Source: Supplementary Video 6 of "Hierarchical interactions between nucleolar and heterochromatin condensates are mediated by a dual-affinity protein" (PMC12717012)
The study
The authors use live imaging, genetics and simulations in Drosophila melanogaster embryos and cultured cells to study how two nuclear condensates, the nucleolus and pericentromeric heterochromatin, are arranged relative to each other during development.

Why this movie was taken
It is one of a series filming successive embryonic cell cycles (13 to 17); this one covers cycle 17, after the blastoderm stage, when cell divisions are asynchronous. Living embryos carry two transgenes: RFP-Fib (Fibrillarin, a nucleolar protein marking the dense fibrillar component), shown in green, and GFP-HP1a (a heterochromatin protein), shown in magenta. There is no mutation or drug treatment. Single panel with several nuclei; each frame is a maximum intensity z projection from an Airyscan confocal microscope. The printed clock runs from 0 to 46 min, with about 2 min between distinct frames (inferred). In the matching figure, times are minutes after mitotic exit; the movie clock probably uses the same zero, but this is not stated. Scale bar 1 µm.

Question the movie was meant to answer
How are the HP1a and Fib signals distributed within nuclei, and relative to each other, over time in cycle 17?

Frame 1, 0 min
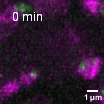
Each nucleus in this embryo builds two neighbouring condensates. HP1a binds H3K9-methylated repeats around the centromeres and gathers them into a heterochromatin domain, while the nucleolus forms on the rDNA, where Fibrillarin marks the dense fibrillar component that processes new rRNA. In *Drosophila* the rDNA arrays lie within the pericentromeric heterochromatin of the X and on the Y (PMC9736023), so the two bodies are tethered along the same chromosomes. Both are largely dismantled in mitosis and must be rebuilt each cycle. The movie asks how they become arranged as cycle 17 proceeds.

If the clock starts at mitotic exit, the best candidate for a newly formed nucleus is a faint HP1a patch near the centre, which has no Fib focus yet. In the companion movie of cycle 16, HP1a is also barely above background at this time. The bright neighbours are probably further into interphase. One holds a compact HP1a mass about 2 µm across with a Fib focus roughly half a micrometre wide at its edge and a dimmer second focus about 1 µm away, perhaps two rDNA arrays. Another is elongated and lumpy, with Fib at its visible tip. A third has a larger Fib body beside weaker, more diffuse HP1a. Such variety fits asynchronous divisions. Some overlap may come from the z projection, and the faint HP1a between the bright domains is probably an unbound pool.

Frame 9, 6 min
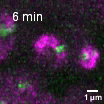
Heterochromatin and a nucleolus are assembling together in the central nucleus, probably as it leaves mitosis. Its HP1a goes from a faint patch to a thin arc at 2 min, a broader curved domain at 4 min and a bright arc with a smaller patch at 6 min, about four times brighter than at the start. Fib is absent at 2 min, appears as a faint focus at the HP1a edge at 4 min, and is a clear body about 0.65 µm wide between the arc and the patch by 6 min. Heterochromatin is therefore detectable first, although an early nucleolus may be too dim to see. The bright neighbour's total HP1a stays within about 15%, and HP1a builds up similarly in the companion cycle 16 movie, so real recruitment is likelier than focus alone, though movement into the imaged volume may add to it.

That neighbour changes shape more than amount. Its compact HP1a mass, still about 2 µm across, becomes lobed, then curves partly around the larger Fib focus, leaving a notch open on one side. A smaller second Fib focus stays about 1 µm away throughout, as two separate rDNA arrays would give. The elongated HP1a mass also shows a Fib focus at each end before it is lost from view, either two arrays or two adjacent nuclei.

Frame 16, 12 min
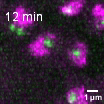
Heterochromatin and nucleolus stay in contact while the HP1a domain keeps changing shape around a Fib body of nearly constant size. In the central nucleus, total HP1a has levelled off after its rise, and Fib sits between a large HP1a arc and a small HP1a patch. The arc then shortens and thickens into a mass about 2 µm across, with Fib in a notch and a thin HP1a arm still beside it. HP1a on both sides of Fib fits rDNA embedded within pericentromeric repeats; the gathering is probably separate heterochromatin regions coalescing.

In the bright neighbour followed from the start, the two Fib foci of 0–6 min become a dim, elongated streak at 8 min and a single spot by 10 min, with similar total Fib. Two nucleoli may have fused, although lining up along the viewing direction would look the same. The spot overlaps HP1a and then reappears in an open notch, which favours rotation of the nucleus over true mixing. Another nucleus ends with two Fib foci along one HP1a edge, either two rDNA arrays or one lobed nucleolus.

Elsewhere, a nucleus with dispersed HP1a loses its Fib focus, becomes an even HP1a haze several micrometres wide at 8 min, then fades. It is probably entering mitosis: the companion cycle 16 movie shows HP1a dispersing and Fib vanishing in this way at the end of the cycle. Leaving the imaged volume could contribute.

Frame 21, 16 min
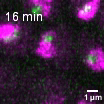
Heterochromatin now holds the nucleolus in a lopsided way in several nuclei, with a thick HP1a mass on one side and a thinner layer around part of the rest. In the central nucleus, HP1a appears on the outer side of Fib by 14 min. By 16 min the HP1a mass is narrower, with Fib at one end inside a faint HP1a cap. Other nuclei show Fib in an HP1a concavity or a patchy Fib body bordered by HP1a. Contact at many viewing angles supports real attachment, probably through the rDNA and its flanking repeats, although projection could add apparent wrapping.

In the nucleus with two Fib foci, both persist at 14 min, then give way to a dimmer, irregular band overlapping the HP1a edge. The foci may be merging or one lobed nucleolus may be turning.

HP1a brightens in some nuclei, but these nuclei also shift considerably, so tissue movement and changing depth could explain this without new recruitment.

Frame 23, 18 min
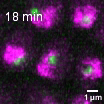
The nuclei travel together by about 1–2 µm, so this is mostly tissue movement, yet each nucleolus stays attached to its heterochromatin. In the central nucleus, the HP1a mass changes from a block with Fib at one end into a slanting crescent with Fib in its hollow, open to the nucleoplasm on one side. The nucleus nearest the right edge now has a C-shaped HP1a domain around Fib, with a small unlabelled gap between them. That gap could be nucleoplasm or another nucleolar layer, such as the granular component, which Fib does not mark.

In the nucleus that earlier had two Fib foci, the spread-out band is now a single irregular body at one HP1a edge. This leans toward merging or one lobed nucleolus, although rotation remains possible. Other nuclei show Fib at the HP1a edge or overlapping it. This variety probably reflects different views of the same lopsided contact, not full enclosure of the nucleolus.

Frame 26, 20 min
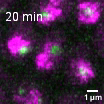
The nucleolus keeps its lopsided contact with heterochromatin while both bodies change shape. In the nucleus that earlier had two Fib foci, the irregular Fib body becomes one brighter, rounder spot about 0.7 µm wide in an HP1a notch. This further favours nucleolar material coalescing and rounding up, as a liquid-like condensate would, although a lobed body seen end-on could look the same.

In the central nucleus, HP1a separates into a dense mass away from the nucleolus and a fainter strip beside Fib, which looks dimmer and more diffuse. Perhaps only a subset of pericentromeric repeats, such as those flanking the rDNA, touches the nucleolus, though a shift in depth could dim both signals.

The C-shaped domain is replaced by HP1a overlapping Fib, so its unlabelled gap was not a lasting feature from this viewpoint. The nucleus above shows Fib centred within HP1a; rotation and projection remain likelier than mixing or full enclosure.

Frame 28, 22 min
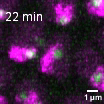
Heterochromatin stays continuous along the side of the nucleolus in the central nucleus. The dense HP1a mass and faint strip seen at 20 min now form one slanting band about 2.5 µm long, with a compact, rounder Fib body against its flank. This weakens my suggestion that only a distinct subset of repeats touches the nucleolus: the apparent split was probably a viewing effect, or the two regions have coalesced.

In the nucleus that earlier had two Fib foci, the bright Fib remains a single body, which continues to fit merging. It has gone from an open notch to one end of the HP1a mass, overlapping it and bordered by a thin outer HP1a layer. A much fainter Fib smear lies about 1.3 µm from it, in weakly labelled nucleoplasm beside the central nucleus; it could be a minor second nucleolus or part of a nucleus at another depth. The nuclei also shift unevenly, by up to about 1 µm, so rotation could produce the new layer without wrapping. In the lowest nucleus, Fib now lies between a small HP1a patch and a larger mass, another view of the lopsided contact.

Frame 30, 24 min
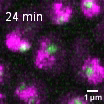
The nucleolus stays attached to one side of the heterochromatin as the nuclei drift together by up to about 1 µm. In the central nucleus, HP1a changes from a dense slanting band to a broader, dimmer, patchy domain with a thin arm reaching up beside Fib. The Fib body remains compact and lies against this flank with little overlap. The heterochromatin may be loosening, but a flattened domain turning from edge-on to a broader view could look the same.

In the nucleus that earlier had two Fib foci, HP1a is now a rounded mass about 1.5 µm across with a smaller lobe beside it. Fib is still one body on that lobe, now exposed at its lower edge. The thin outer HP1a layer of 22 min therefore did not progress to enclosure, which favours rotation over wrapping.

The lowest nucleus has Fib at one HP1a edge and a faint second focus at the opposite edge, either a second rDNA array or an overlapping neighbour.

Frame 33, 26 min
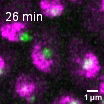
The nucleolus keeps one face against the heterochromatin and the other open to the nucleoplasm, most clearly in two nuclei. In the central nucleus, the patchy HP1a domain is again a crescent, with a compact Fib body about 0.7 µm wide in its hollow. A similar crescent appeared at 18 min, so this shape recurs, and the loosening I suggested at 24 min now looks more like a change of view.

In the nucleus that earlier had two Fib foci, the HP1a lobe over Fib is gone. Fib now protrudes from one end of a broader HP1a mass, overlapping it only where they touch. That lobe probably lay above or below the nucleolus, so the overlap was projection rather than mixing. The nuclei drift unevenly, which makes rotation plausible.

The lowest nucleus shows the reverse, with Fib signal overlapping central HP1a. Its faint second focus persists at the end of a weak HP1a tail, now about 1.2 µm from the first instead of 1.5 µm at 24 min. Two rDNA arrays drawing nearer, a turning nucleus or an overlapping neighbour would all fit.

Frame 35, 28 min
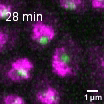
The nucleolus keeps its one-sided contact with heterochromatin as the nuclei are carried almost 2 µm together, probably by tissue movement. In the central nucleus, the HP1a crescent survives the move, with the compact Fib body still in its open hollow. This suggests that the crescent is a stable arrangement in this nucleus.

In the nucleus that earlier had two Fib foci, Fib remains one round body about 0.7 µm wide, but goes from protruding at one end of HP1a to sitting in a shallow notch on its underside, a swing of about 60°. The central nucleus barely turns, so these nuclei may rotate independently, although Fib sliding along HP1a or HP1a reshaping could also contribute.

A nucleus entering from the edge has Fib between a dense HP1a mass and a fainter, partial HP1a layer, with a small, weakly labelled pocket beside it. In the lowest nucleus, two Fib spots of unequal brightness now lie within HP1a about 0.7 µm apart, compared with 1.2 µm at 26 min, and their total Fib is not lower. This fits two nucleoli of one nucleus converging, though rotation could shorten the projected distance.

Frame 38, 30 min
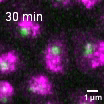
The nucleolus keeps its attachment to heterochromatin while the nuclei are carried together by about 1 µm. In the central nucleus, the crescent gives way to an upright HP1a block, with Fib near one end, overlapping HP1a and bordered by a thin rim. This corrects my 28 min suggestion that the crescent was stable: the contact persists, but its outline does not, probably because the nucleus is turning.

In the nucleus that earlier had two Fib foci, Fib stays a single round body under one end of an HP1a arch, whose other arm is separated from it by a gap. A nucleus beside the central one, possibly the one that lay there at 26 min, shows the clearest side view: an elongated Fib body, almost 1 µm long, touches a large HP1a mass on one side and faces faint nucleoplasmic HP1a on the other. Here the nucleolus is plainly not enclosed.

In the lowest nucleus, Fib is now one faint streak along an HP1a edge, with two dim maxima still about 0.7 µm apart and nearly unchanged total signal. Two nucleoli may be joining, although a single stretched nucleolus seen at low signal would look similar.

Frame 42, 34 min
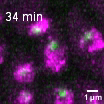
The nucleolus keeps one-sided contact with heterochromatin as the nuclei shift unevenly. In the central nucleus, Fib lies over the HP1a flank at 32 min, then projects from its upper end at 34 min, while HP1a broadens to about 2 µm and becomes patchier. The thin rim seen at 30 min therefore did not become an enclosure, which again fits a turning nucleus better than wrapping, though some HP1a loosening remains possible.

In the nucleus beside it, the elongated Fib body looks compact, then dimmer, as HP1a forms a C-shaped domain around a weakly labelled pocket, with Fib on the pocket's rim. Similar pockets appeared at 18 and 28 min, so they may reflect a real nucleolar layer lacking both markers, such as the granular component; a fold enclosing nucleoplasm would look the same.

In the nucleus that earlier had two Fib foci, Fib stays single but now overlaps HP1a. The lowest nucleus can no longer be identified confidently.

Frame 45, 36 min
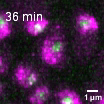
The nucleolus remains attached to one side of the heterochromatin while nuclei shift by different amounts, up to about 1.5 µm. In the central nucleus, Fib no longer projects from the end of HP1a. It lies in a side hollow of a broad, patchy HP1a crescent, with only faint HP1a on its outer face. The crescent has therefore returned after its loss at 30 min, as expected if one lopsided arrangement is seen from changing angles. The patchiness persists, so some heterochromatin loosening is still possible.

The nucleus diagonally below it gives a clearer test: Fib overlapping the middle of HP1a at 34 min now sits at one edge, which favours overlap by projection over mixing.

The neighbour with the C-shaped domain, if it is the same nucleus, now has an elongated Fib body bordered by HP1a on most sides, thickest on one. Its weakly labelled pocket has gone from view, so this frame does not strengthen the granular-component idea.

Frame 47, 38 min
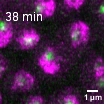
The nucleolus keeps its contact with heterochromatin while the nuclei are carried together by up to about 1 µm, those lower in the field moving less. In the central nucleus, the broad, patchy HP1a crescent becomes a dense, smoother mass, with a compact Fib body in a notch at one end and only a faint HP1a cap beyond it. The return of dense HP1a within 2 min argues against the progressive loosening I kept open at 34 and 36 min. A change of viewing angle or depth is likelier.

The neighbour with the C-shaped domain again shows a weakly labelled pocket, with HP1a curving around one side and Fib on the other. Its recurrence gives some support to a real compartment, perhaps the granular component, although a nucleoplasmic fold still fits.

In the nucleus diagonally below the central one, Fib goes from one edge to a dim, diffuse patch inside a thin HP1a rim, probably through rotation and a shift in depth.

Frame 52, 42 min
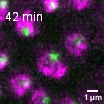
The nucleolus keeps its side-on contact with heterochromatin, while its apparent enclosure proves reversible again. In the central nucleus, the faint HP1a cap over Fib persists at 40 min but is gone by 42 min, leaving a bright Fib body about 0.7 µm wide exposed in the hollow of a broad HP1a crescent. This HP1a domain now spans about 2.6 µm, wider than the dense mass at 38 min. A turning nucleus explains both changes, but the larger span means my 38 min argument against gradual loosening was too strong.

Two neighbours fit turning. In one, Fib overlapping the middle of HP1a moves to its edge at 40 min, then sits in an open notch. In the nucleus diagonally below the central one, Fib becomes compact again and switches from one side of HP1a to the other within 2 min, probably too fast for wrapping or growth.

The neighbour with the weakly labelled pocket now shows dimmer, patchy HP1a overlapping faint Fib, so the granular-component idea gains no support here.

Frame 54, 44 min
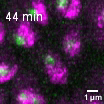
The nucleolus remains attached to one face of the heterochromatin late in the cycle, even as the nuclei shift unevenly, by up to about 1 µm. In the central nucleus, the broad HP1a crescent becomes a narrower, patchy mass about 1.8 µm across, with a dimmer Fib body at one end and only a little HP1a around it. HP1a falls by about a quarter and Fib by more, while some neighbours stay bright. A shared fall points to the nucleus turning or sinking partly out of the imaged volume, not to bleaching or heterochromatin loosening alone. The 2.6 µm width at 42 min was therefore not a lasting expansion.

In the nucleus above and to its left, Fib moves from an open notch to the flank of an elongated HP1a domain, most of its surface now exposed, which again fits rotation better than wrapping. A neighbour entering from the edge instead shows Fib cupped by HP1a with a long curved arm.

Below, two Fib foci now lie within one HP1a patch. Two neighbouring nuclei were visible there at 42 min, so overlap between them is likelier than a nucleolus splitting.

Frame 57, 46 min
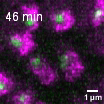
The nucleolus ends the movie still attached to heterochromatin, with no shared progression to full enclosure. The nuclei are carried by about 1–2 µm, yet the central one barely changes its layout: a Fib body sits at one end of a dim, elongated HP1a domain, with a thin HP1a layer on its outer side. Its HP1a and Fib are now both only about half as bright as at 42 min, while nuclei to its left and above are nearly unchanged, so it is probably slipping out of the imaged depth. Its neighbour turns more clearly. Fib that overlapped HP1a at 44 min is now a faint, elongated body along one flank, so that overlap was probably projection rather than mixing.

In the uppermost nucleus, HP1a forms a thick C around a compact Fib body, with weaker HP1a opposite and a small unlabelled gap, which could be another nucleolar layer or nucleoplasm. Below, the two Fib foci give way to one in view, which still fits overlapping neighbours better than a splitting nucleolus.

Across the movie, the lasting feature is a lopsided contact, probably maintained by rDNA and its flanking repeats, while apparent wrapping comes and goes.

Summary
Heterochromatin and the nucleolus assemble side by side, probably tethered because rDNA lies among the repeats of the X and Y. The central nucleus shows assembly best. HP1a is a faint patch at 0 min, an arc at 2 min and about four times brighter by 6 min, then levels off. Fib is absent at 2 min, faint at the HP1a edge at 4 min, and a compact body from 6 min, mostly 0.6–0.8 µm wide. A bright neighbour changes little in total HP1a meanwhile, and the companion cycle 16 movie shows a similar rise, so recruitment is likelier than focus alone. From then on, contact persists while its outline changes. The central nucleus shows an HP1a crescent with Fib in its hollow at 18, 26, 36 and 42 min, but Fib at one end of HP1a at 30, 38 and 46 min. These reversals favour nuclear rotation in a drifting tissue, though HP1a reshaping may contribute. At 46 min, neighbours range from a C-shaped HP1a domain around Fib to Fib on an exposed flank.

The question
Partly answered. Early in the central nucleus, HP1a appears as an arc, and Fib then forms at its edge (2–6 min). Later, HP1a occupies one large, sometimes lobed domain, and most clear nuclei carry one compact Fib body touching it. HP1a partly surrounds Fib, thick on one side and thin or absent on the other (18, 26, 36 and 42 min, and the uppermost nucleus at 46 min). In most frames it borders roughly a third to two thirds of the central Fib outline, with no steady rise to enclosure. Curved, cup-like HP1a also appears in the companion three-dimensional rendering of late epidermis, so partial surrounding is real there. Apparent mixing, as at 26 min beside the central nucleus, is probably projection. Projection, drift, rotation and nuclei entering late prevent a firm three-dimensional answer, and asynchronous divisions mean the clock may not fit every nucleus. One neighbour probably enters mitosis at 6–10 min.

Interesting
First, a weakly labelled gap sometimes separates Fib from HP1a (18, 28, 34, 38 and 46 min). The granular component might lie there, although a nucleoplasmic fold would look the same. Confidence is low to moderate. Adding a granular-component marker, such as tagged nucleophosmin, in single optical sections would test this.

Second, two Fib foci give way to one in at least two nuclei: in the bright neighbour (two at 0–6 min, one by 10 min) and in another nucleus through a band (12–20 min). In a third, two foci draw from about 1.5 to 0.7 µm apart (24–30 min). Total Fib is broadly conserved, so nucleoli from two rDNA arrays may have fused. Confidence is moderate, because rotation, a lobed nucleolus or an overlapping neighbour could explain single cases. Faster three-dimensional imaging with labelled rDNA, in embryos of known sex, would separate these.

Third, HP1a looks dimmer and porous in two adjacent nuclei at 46 min, while others remain bright. Fib dims too; in the central nucleus both fall to about half between 42 and 46 min, so loss of depth is likelier than loosening. Replication of the repeats is an unlikely cause if these are epidermal cells, which arrest in G1 of cycle 17 (PMC11702538), but the tissue is not stated. Confidence in a real change is low. A PCNA reporter and HP1a volume measurements in tracked nuclei would test it.

